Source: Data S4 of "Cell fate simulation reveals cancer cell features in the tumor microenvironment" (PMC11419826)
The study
The authors film cultured human cancer cell lines for days, track each cell and its progeny to build cell lineage data, and use these data to simulate cell populations in a model tumor microenvironment.

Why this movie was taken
It shows the tracking of the pancreatic cancer line MiaPaCa2 (label at top left), untreated, in a chamber slide at 37 °C. Imaging is label-free near-infrared differential interference contrast (grayscale); there is no fluorescent reporter. The single panel is stitched from several fields of view. Coloured marks and small numbers are overlaid on cells by software; the text does not define the colours, but tracking assigns each starting cell a lineage number. Some cells carry no coloured number. Images were acquired every 10 min; the printed clock runs from 0 to about 5,920 min over 301 frames, so the movie probably shows about 20 min per frame. The green scale bar's length is not stated.

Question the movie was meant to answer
What does each cell and its progeny do over several days in culture, and how does the number of cells change with time?

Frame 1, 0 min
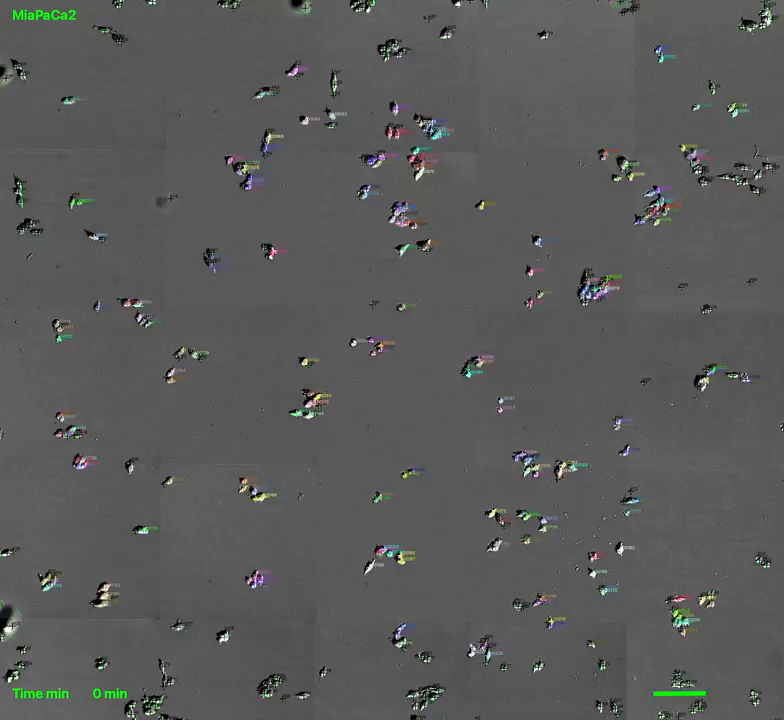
These MiaPaCa2 cells are a human pancreatic carcinoma population at low density, attached to the chamber floor as single cells and small groups with wide bare spaces between them. The line carries homozygous KRAS G12C, mutant TP53 (R248W) and a CDKN2A deletion that removes p16 [PMC4756684], so growth signalling is persistent and cell-cycle brakes are weak. It is classed as quasi-mesenchymal [PMC11640004] and expresses vimentin, although E-cadherin has also been detected in it [PMC4756684]; a partly mesenchymal state would fit the loose, irregular groups seen here rather than smooth epithelial sheets. Neighbours may be sisters from recent divisions or cells that settled together; one frame cannot tell.

Some cells are drawn out into short spindles, as adherent, possibly migrating cells would be, while others are compact and round. Because DIC contrast follows optical-path gradients, thick round cells stand out, but rounding could mean mitosis, weak adhesion or early death, and only later behaviour will separate these.

Over about four days, untreated, each tracked cell can divide, die, fuse with another cell or persist without dividing. Numbered founders let each outcome be assigned to a lineage, showing whether growth is shared evenly or carried by a few prolific families. At time zero, open substrate leaves ample room to spread, so crowding should not yet limit most cells.

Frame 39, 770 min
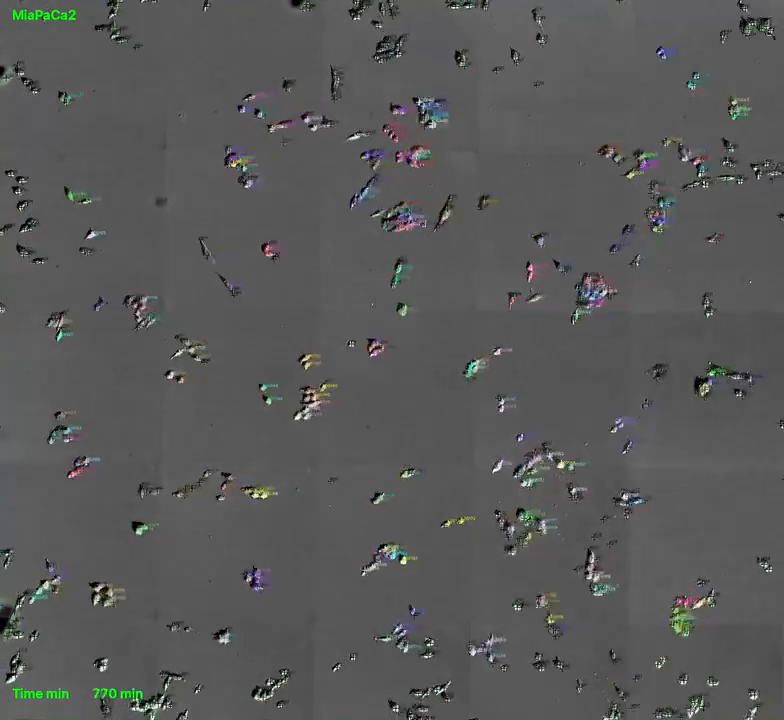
Over these roughly 13 hours the MiaPaCa2 cells spread, crawl and begin to divide, so the number of distinguishable cell bodies rises by about a third, unevenly. Below the upper central cluster, two initially compact neighbours stretch into long spindles within hours, probably as actin protrusion and new adhesions pull them out along the substrate. One of them draws into a round body by about 530 min and becomes two adjoining bodies by about 590–610 min, which fits an hour of mitotic rounding followed by division. A lone cell above the large right-hand cluster stays single to about 590 min, is a pair by about 610 min, and its probable daughters have moved apart by 770 min. Their separation suits weak cell–cell adhesion.

Other groups behave differently: the large cluster broadens but holds together, while the looser group above it sheds cells into open space. Staggered divisions fit an unsynchronised population.

Not every founder contributes. Beside the small central group, one bright, numbered cell spreads a little, rounds up again, and at about 750 min abruptly loses both its brightness and its number, leaving a small unmoving remnant. Death is the likeliest reading, although no fragmentation is resolved.

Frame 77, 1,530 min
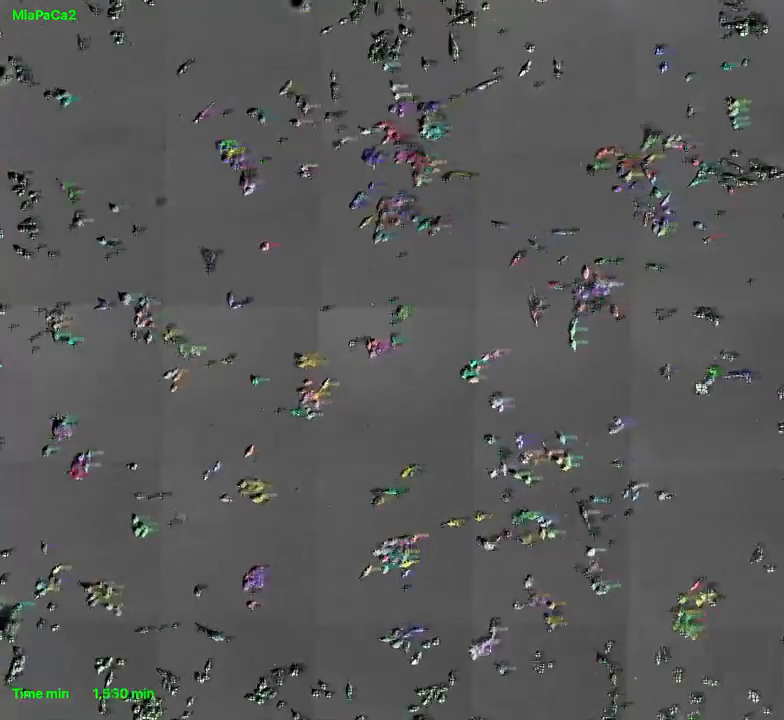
The MiaPaCa2 population is now growing and scattering together: distinguishable cell bodies rise by about 40% in under 13 hours, and the upper central clumps fill the gaps between them, probably by both division and crawling. Near the upper right edge, one of two touching cells gives way to a pair of small bodies by about 1,110 min, and the probable daughters lie apart by about 1,390 min. Its neighbour, a short spindle, rounds up at about 1,490 min and shows two adjoining bodies by about 1,530 min. An unmarked compact cell that lies beside that spindle crawled there from the group above, so it is not a daughter.

The large right-hand cluster, which held together earlier, now loosens. Its compact mass becomes radiating arms, and short spindles occupy the space above it from about 1,270 min, some perhaps arriving from neighbouring groups. Weak cohesion with protrusion into bare substrate would produce this. The lower-right cluster stays compact, so scattering is uneven.

One isolated cell left of the centre draws in by about 1,150 min and remains small and compact to 1,530 min. Normal mitotic rounding usually lasts about an hour, so mitotic arrest, failing adhesion or early death are likelier; its fate is open.

Some marks at a stitching seam lack cell bodies, so mark number alone would overstate growth.

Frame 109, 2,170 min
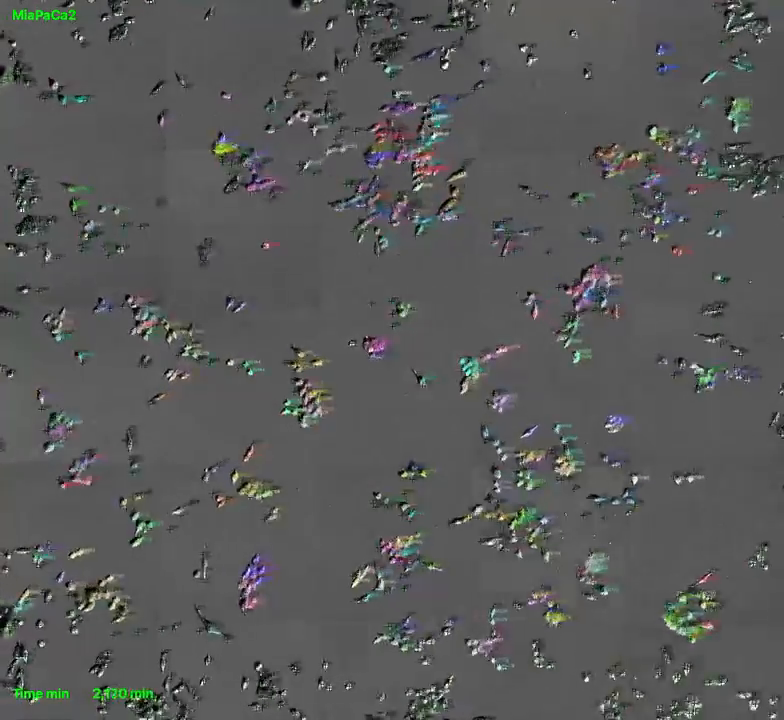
The MiaPaCa2 population keeps growing, but its groups now both spread and draw together. In the lower right-centre, two neighbouring groups fill much of the space between them, probably through division and crawling. To their right, an isolated cell remains single to about 1,960 min, gives way to adjoining bodies by 2,080 min and a separated pair by 2,170 min, consistent with division.

Just below, a loose string of cells gathers into a compact patch. The large right-hand cluster also draws its arms in, so its earlier loosening was not one-way scattering. Transient contacts and actomyosin contraction could gather cells even where stable junctions are weak. The lower-right cluster stays cohesive while one edge cell extends outward as a spindle.

The isolated compact cell left of the centre persists, about 17 hours after drawing in. Without division or visible fragmentation, prolonged non-cycling with poor spreading now seems likelier than mitotic arrest, although slow death remains possible.

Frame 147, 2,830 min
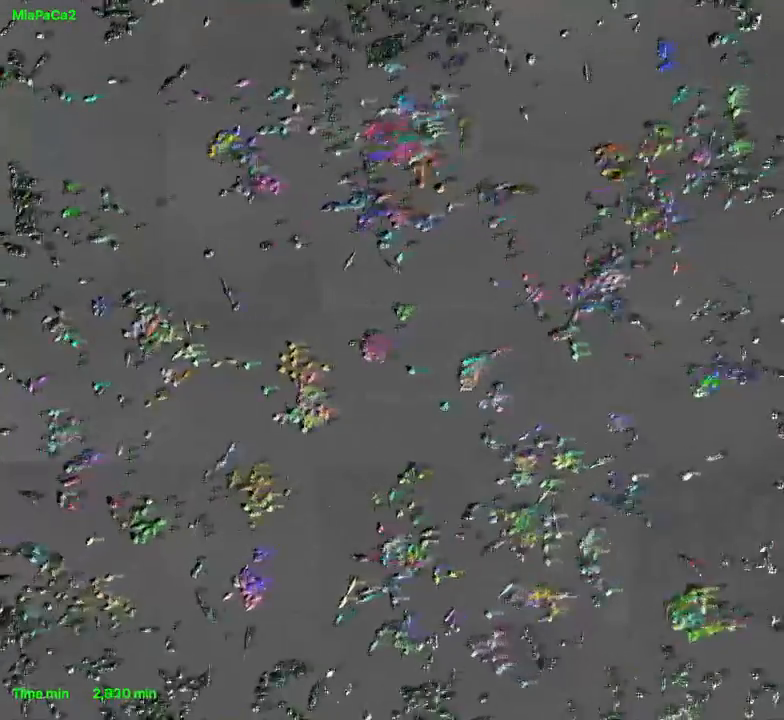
The MiaPaCa2 cells keep dividing, with distinguishable bodies up by about a third since 2,170 min, and local growth now fills in many groups faster than crawling disperses them. Right of the centre, a lone cell remains single to about 2,400 min. By about 2,490 min two bodies are present, and by 2,930 min the probable daughters lie several cell lengths apart, which again suggests weak sister adhesion and active motility.

Elsewhere, progeny seem to stay together. The small central cluster becomes a larger rounded patch, and two groups to its left close into one column. The lower-right cluster also broadens, while its protruding edge spindle ends up separate. The large right-hand cluster extends arms toward the groups above, so a shifting balance between protrusion, contraction and transient contacts explains this better than a fixed switch to scattering. Open substrate persists, so crowding probably limits only cluster interiors.

The isolated cell left of the centre, compact since about 1,150 min, abruptly dims at about 2,650 min, and a small remnant then stays exactly in place. After about 25 hours without dividing or respreading, this sudden loss of contrast makes death the likeliest fate, although rupture or fragmentation is not resolved.

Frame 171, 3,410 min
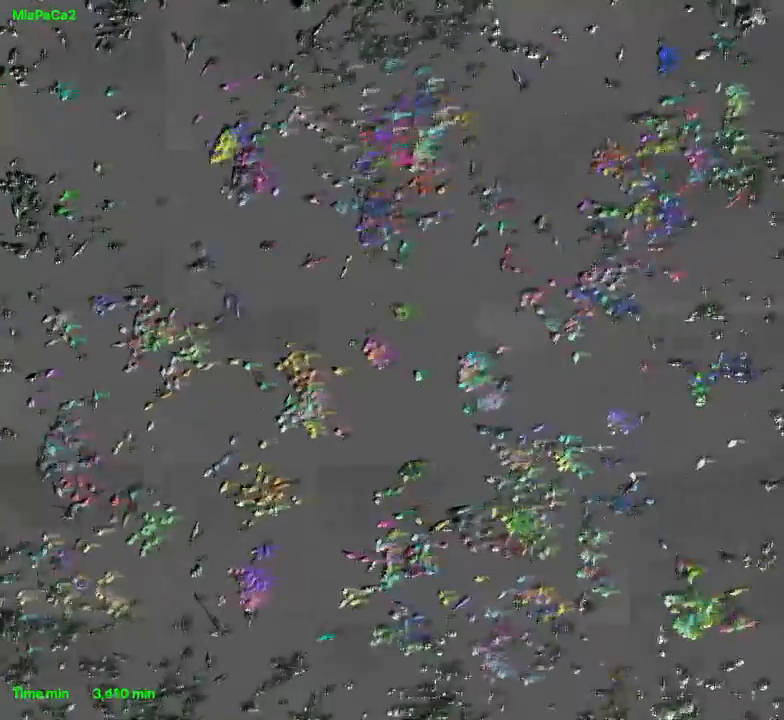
The MiaPaCa2 groups now mostly join through their edges, as division and crawling close the gaps between them. Right of the centre, two small neighbouring groups approach and become one column by about 3,120 min, while two groups near the left edge fill into an arc. Lower down, elongated cells from about 3,000 min bridge the lower central group and its right-hand neighbour. This probably reflects protrusion into bare substrate followed by transient contact.

Motility also separates cells: the spindle group between the upper central and upper right clusters breaks up by about 3,000 min, leaving scattered cells. The lower-right cluster, cohesive until now, extends cells upward and sideways by about 3,120 min, so its cohesion was not fixed.

Growth is uneven, with the small central patch barely enlarging. Slower cycling, loss or emigration could explain this; no clear death is resolved.

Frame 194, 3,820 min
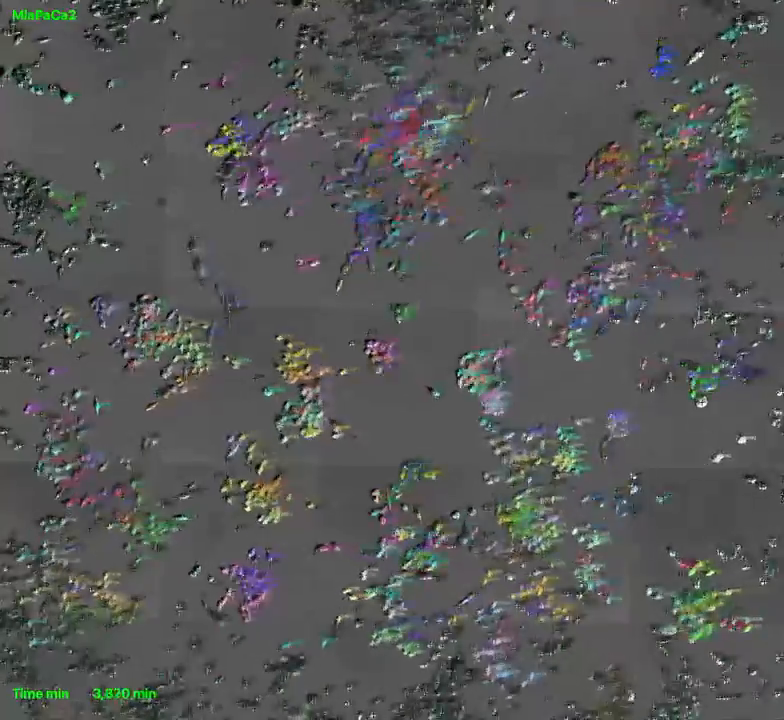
The MiaPaCa2 groups keep remodelling faster than division alone would explain, with joining and separation under way together. The column right of the centre extends downward until its lower cells nearly meet the large lower group, whereas the elongated cells bridging that group to its left-hand neighbour break up into scattered bodies. That loss supports transient contacts rather than maturing junctions.

Tightening is equally local: the group between the upper-left group and the left-edge arc keeps a dense core as the chain of cells trailing to its right thins, while the arc loosens. Contraction, local division and emigration could all contribute, so density alone cannot measure growth. Distinguishable bodies nevertheless rise by about 13% in under eight hours, so division continues alongside the movement.

At the lower edge of the small group near the right margin, a bright round body has persisted since about 3,190 min, some 11 hours, without resolving into a pair. Prolonged mitosis, detachment or early death is likelier than ordinary mitotic rounding, but its fate remains open. Ample bare substrate still remains.

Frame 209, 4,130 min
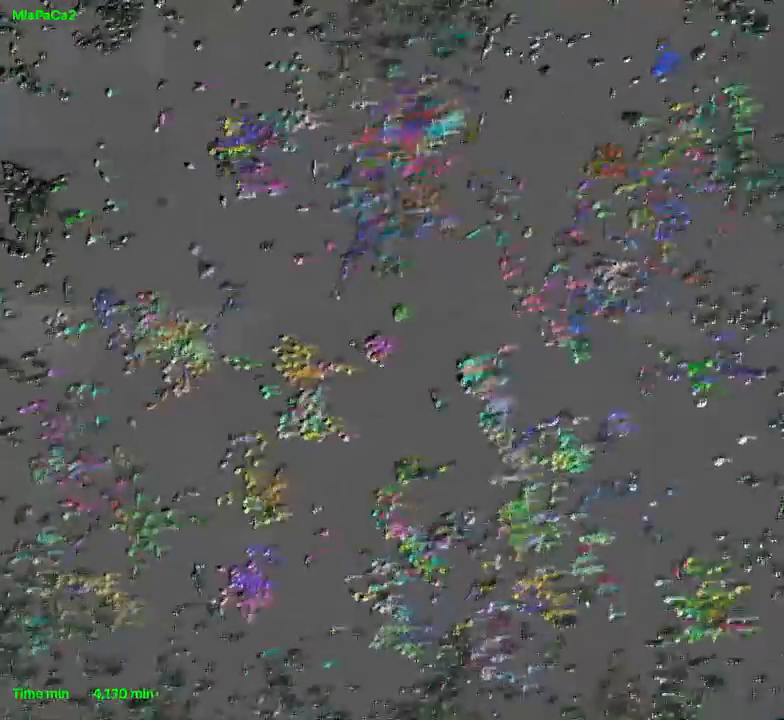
The MiaPaCa2 cells continue to close gaps between neighbouring groups while shedding cells elsewhere. The column right of the centre extends its lower end until it meets the large group beneath it, leaving a nearly continuous strip by 4,170 min. Crawling probably dominates: distinguishable bodies rise by only about 6% over these five hours, as staggered divisions would produce. Beside that group, a loose set of cells strings out and then thins into scattered individuals, so merging and dispersal proceed within a few cell lengths of each other.

Left of the centre, a chain of elongated cells shortens into separate compact bodies, probably as they retract protrusions and lose adhesion at their ends. This alone does not indicate mitosis.

The bright round body near the right margin remains round and unpaired, now for about 16 hours. Ordinary mitosis is therefore very unlikely; arrest, detachment or death remain possible. The small central patch shows no clear growth in this interval.

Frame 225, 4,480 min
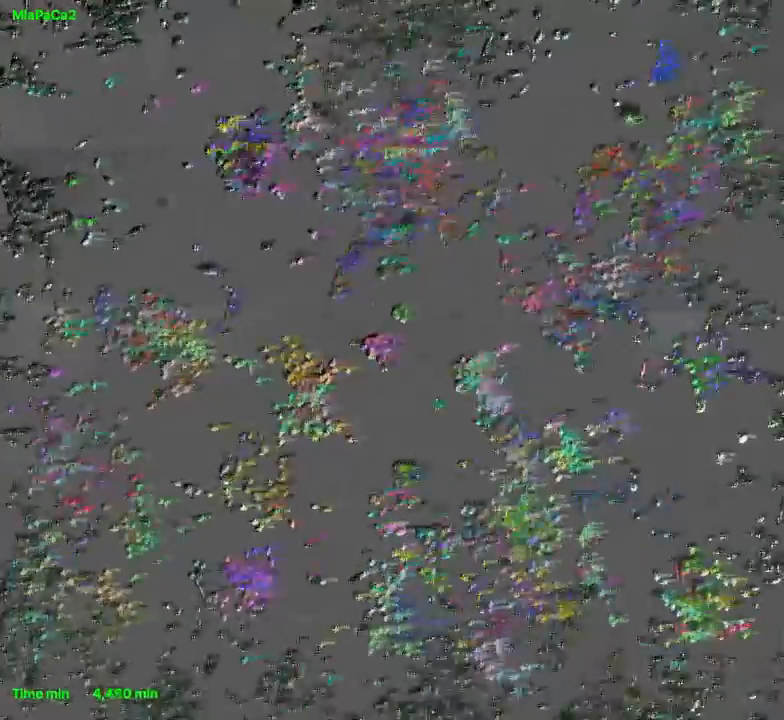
The MiaPaCa2 groups rearrange visibly while the population keeps growing: distinguishable bodies rise by about 11% in just over five hours, although the covered floor increases less, so new cells mostly fill existing groups. The upper-left group fills in between its upper and lower parts and rounds into a denser patch. By contrast, the compact group left of the lower centre opens from about 4,280 min into a loose ring with bare substrate inside. Outward crawling and weak cohesion would explain that opening; loss of a few cells could contribute, but none is seen dying there.

The strip linking the column right of the centre to the large group below persists, so contact can last hours, although it does not prove stable junctions. The isolated cell beside that column shortens, extends again and recompacts without yet producing a pair, which fits protrusion and contraction, or rounding before a division.

The bright round body near the right margin remains unpaired after roughly 22 hours, further weakening ordinary mitosis. The small central patch now enlarges by roughly a fifth, so its family is still proliferating or spreading.

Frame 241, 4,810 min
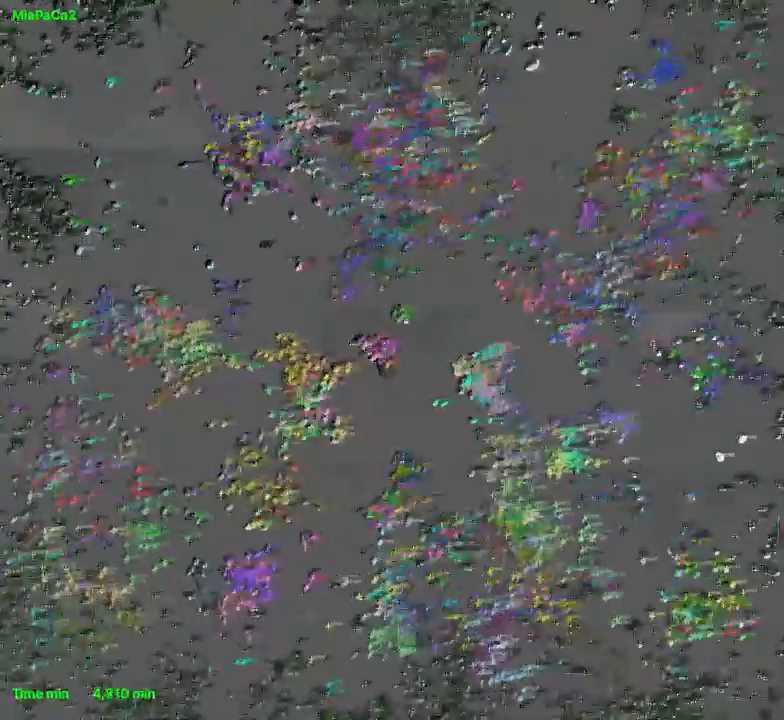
Contraction and spreading keep reversing locally over these 5.5 hours, while the MiaPaCa2 population adds about 8% more distinguishable bodies, mostly within existing groups. The column right of the centre draws into a denser, broader head while its connection to the large group below thins. Cells pulling together or moving away from the neck would explain this, and added divisions could thicken the head. The strip is therefore another labile contact.

The loose ring left of the lower centre partly refills, whereas the dense upper-left group loosens and strings cells from its edges. This favours shifting motility and adhesion over permanent cell loss from the ring.

The isolated cell beside the column gives way to two adjoining bodies by about 4,590–4,670 min, and both remain side by side at 4,810 min, so it probably divided. The long-lived bright body near the right margin shrinks and fades from about 4,550 to 4,730 min with no spread cell taking its place; detachment or death is therefore likelier than respreading. The small central patch enlarges again, modestly.

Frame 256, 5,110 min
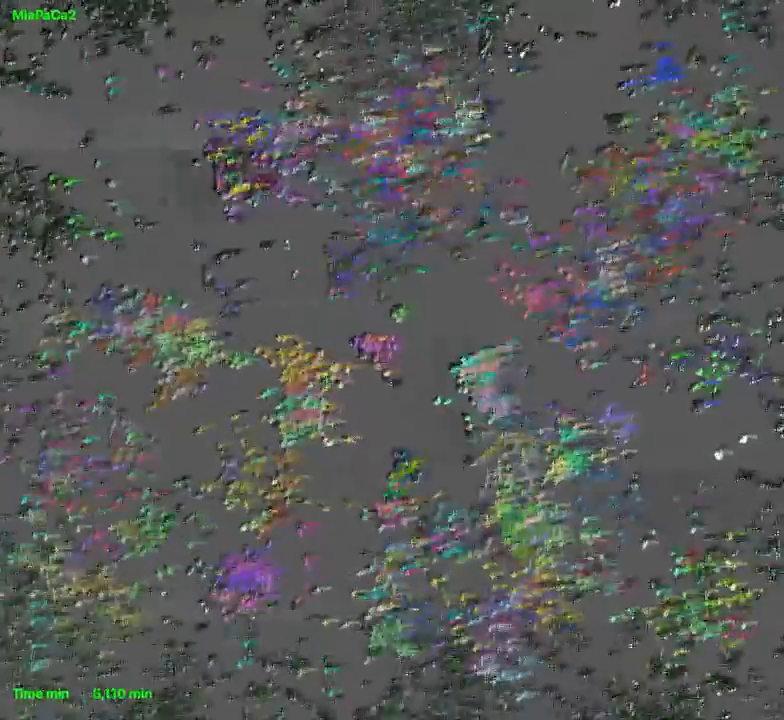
The MiaPaCa2 population gains little covered area over these five hours but still adds cells, with about 6% more distinguishable bodies and denser marked families, so division continues while local motility reshapes the groups. Cells fill the space between the upper-left group and the upper central cluster, making their edges more continuous. Just left of the centre, compact cells stretch into curved spindles by about 4,970 min and stay extended, probably by actin-driven protrusion and new adhesion. The dense group in the lower left instead draws in its trailing lower edge and rounds up, consistent with contraction or local crowding.

The probable sisters beside the column stay next to each other some seven to eight hours after they first appeared, although earlier probable daughters moved apart sooner. Two bright, compact bodies in the bare area near the right margin persist throughout, too long for ordinary mitotic rounding; poor adhesion or early death is likelier. The small central patch widens and sends out a short trail of cells, enlarging by about a sixth.

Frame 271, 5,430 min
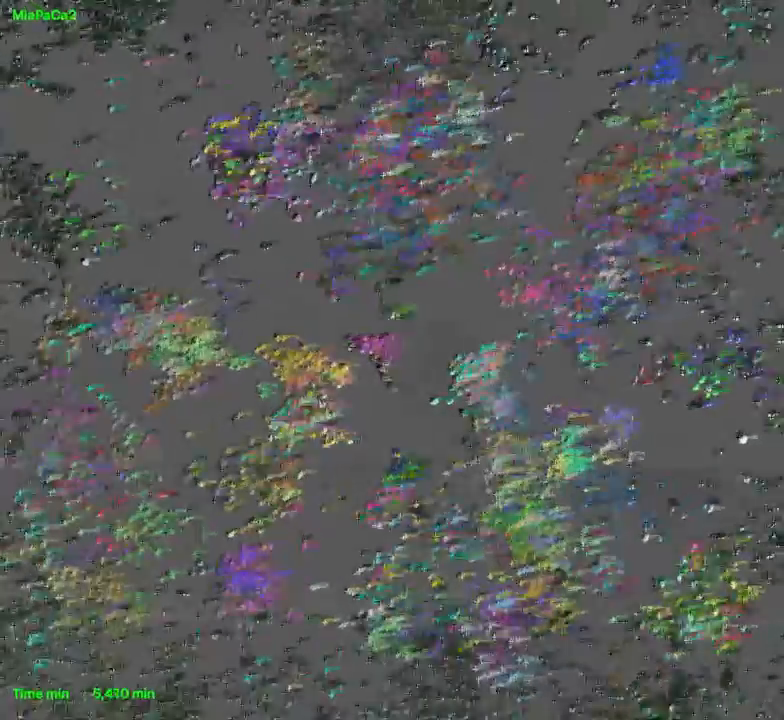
The MiaPaCa2 cells keep redistributing over these five hours while growth continues slowly, with only about 3% more distinguishable bodies, a count that crowding must by now hold down. Between the lower central group and the large group beside it, a dense knot of cells loosens and its members scatter into the gaps, leaving a more even, porous field. Crawling with weak cohesion explains this best, though divisions may add cells. The lower-right cluster keeps its leftward arm of extended cells, so it does not tighten here.

The probable sister pair beside the column now opens a clear gap between its two bodies, more than ten hours after they appeared. Sisters therefore separate at very different speeds in this culture, which supports division here.

Of the two bright bodies near the right margin, the lower one shrinks from about 5,310 min and by 5,410 min has lost its number, leaving only a small unmoving remnant. Death is the likeliest reading, although detachment of most of the cell would look similar. The other stays bright and unpaired. The small central patch changes outline without clear growth, so lineage expansion remains uneven.

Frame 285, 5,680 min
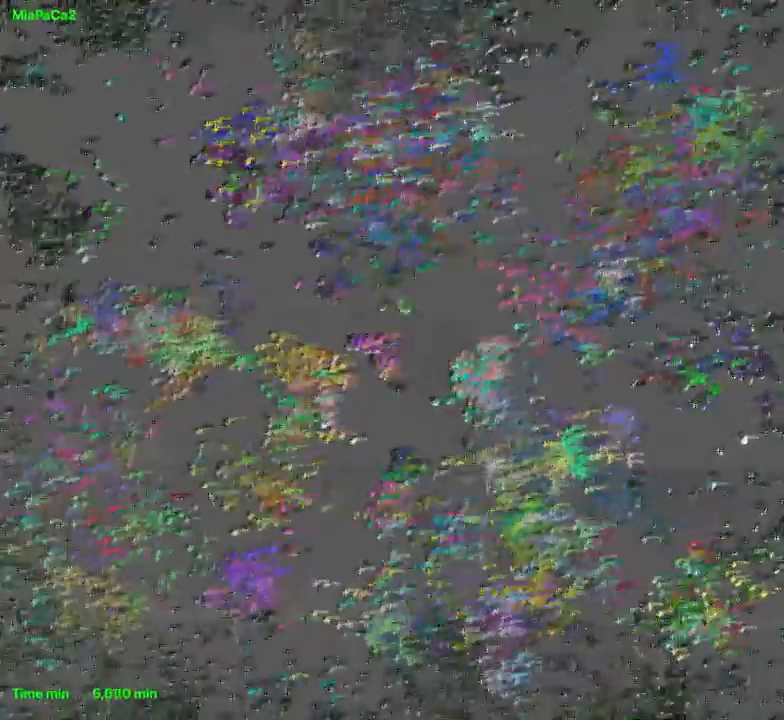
Over these roughly four to five hours, the MiaPaCa2 cells in the upper-left group and upper central cluster spread into one broad, porous field. The dense patches thin as members move into the former gap. So much filling in so little time again points to crawling more than division, although the population as a whole still gains about 6% in distinguishable bodies. The group between the upper central and large right-hand clusters also loosens.

Left of the centre, the curved spindles shorten to compact bodies or leave, so their extension was temporary; retraction of protrusions and adhesions is likely. The small central patch fills out slightly, by gathering, added cells or both.

If similar marks denote one lineage, families intermix in the merged field but stay together in the lower-left patch, probably reflecting local differences in motility and crowding. The probable sister pair beside the column remains close, and one bright body near the right margin persists unpaired.

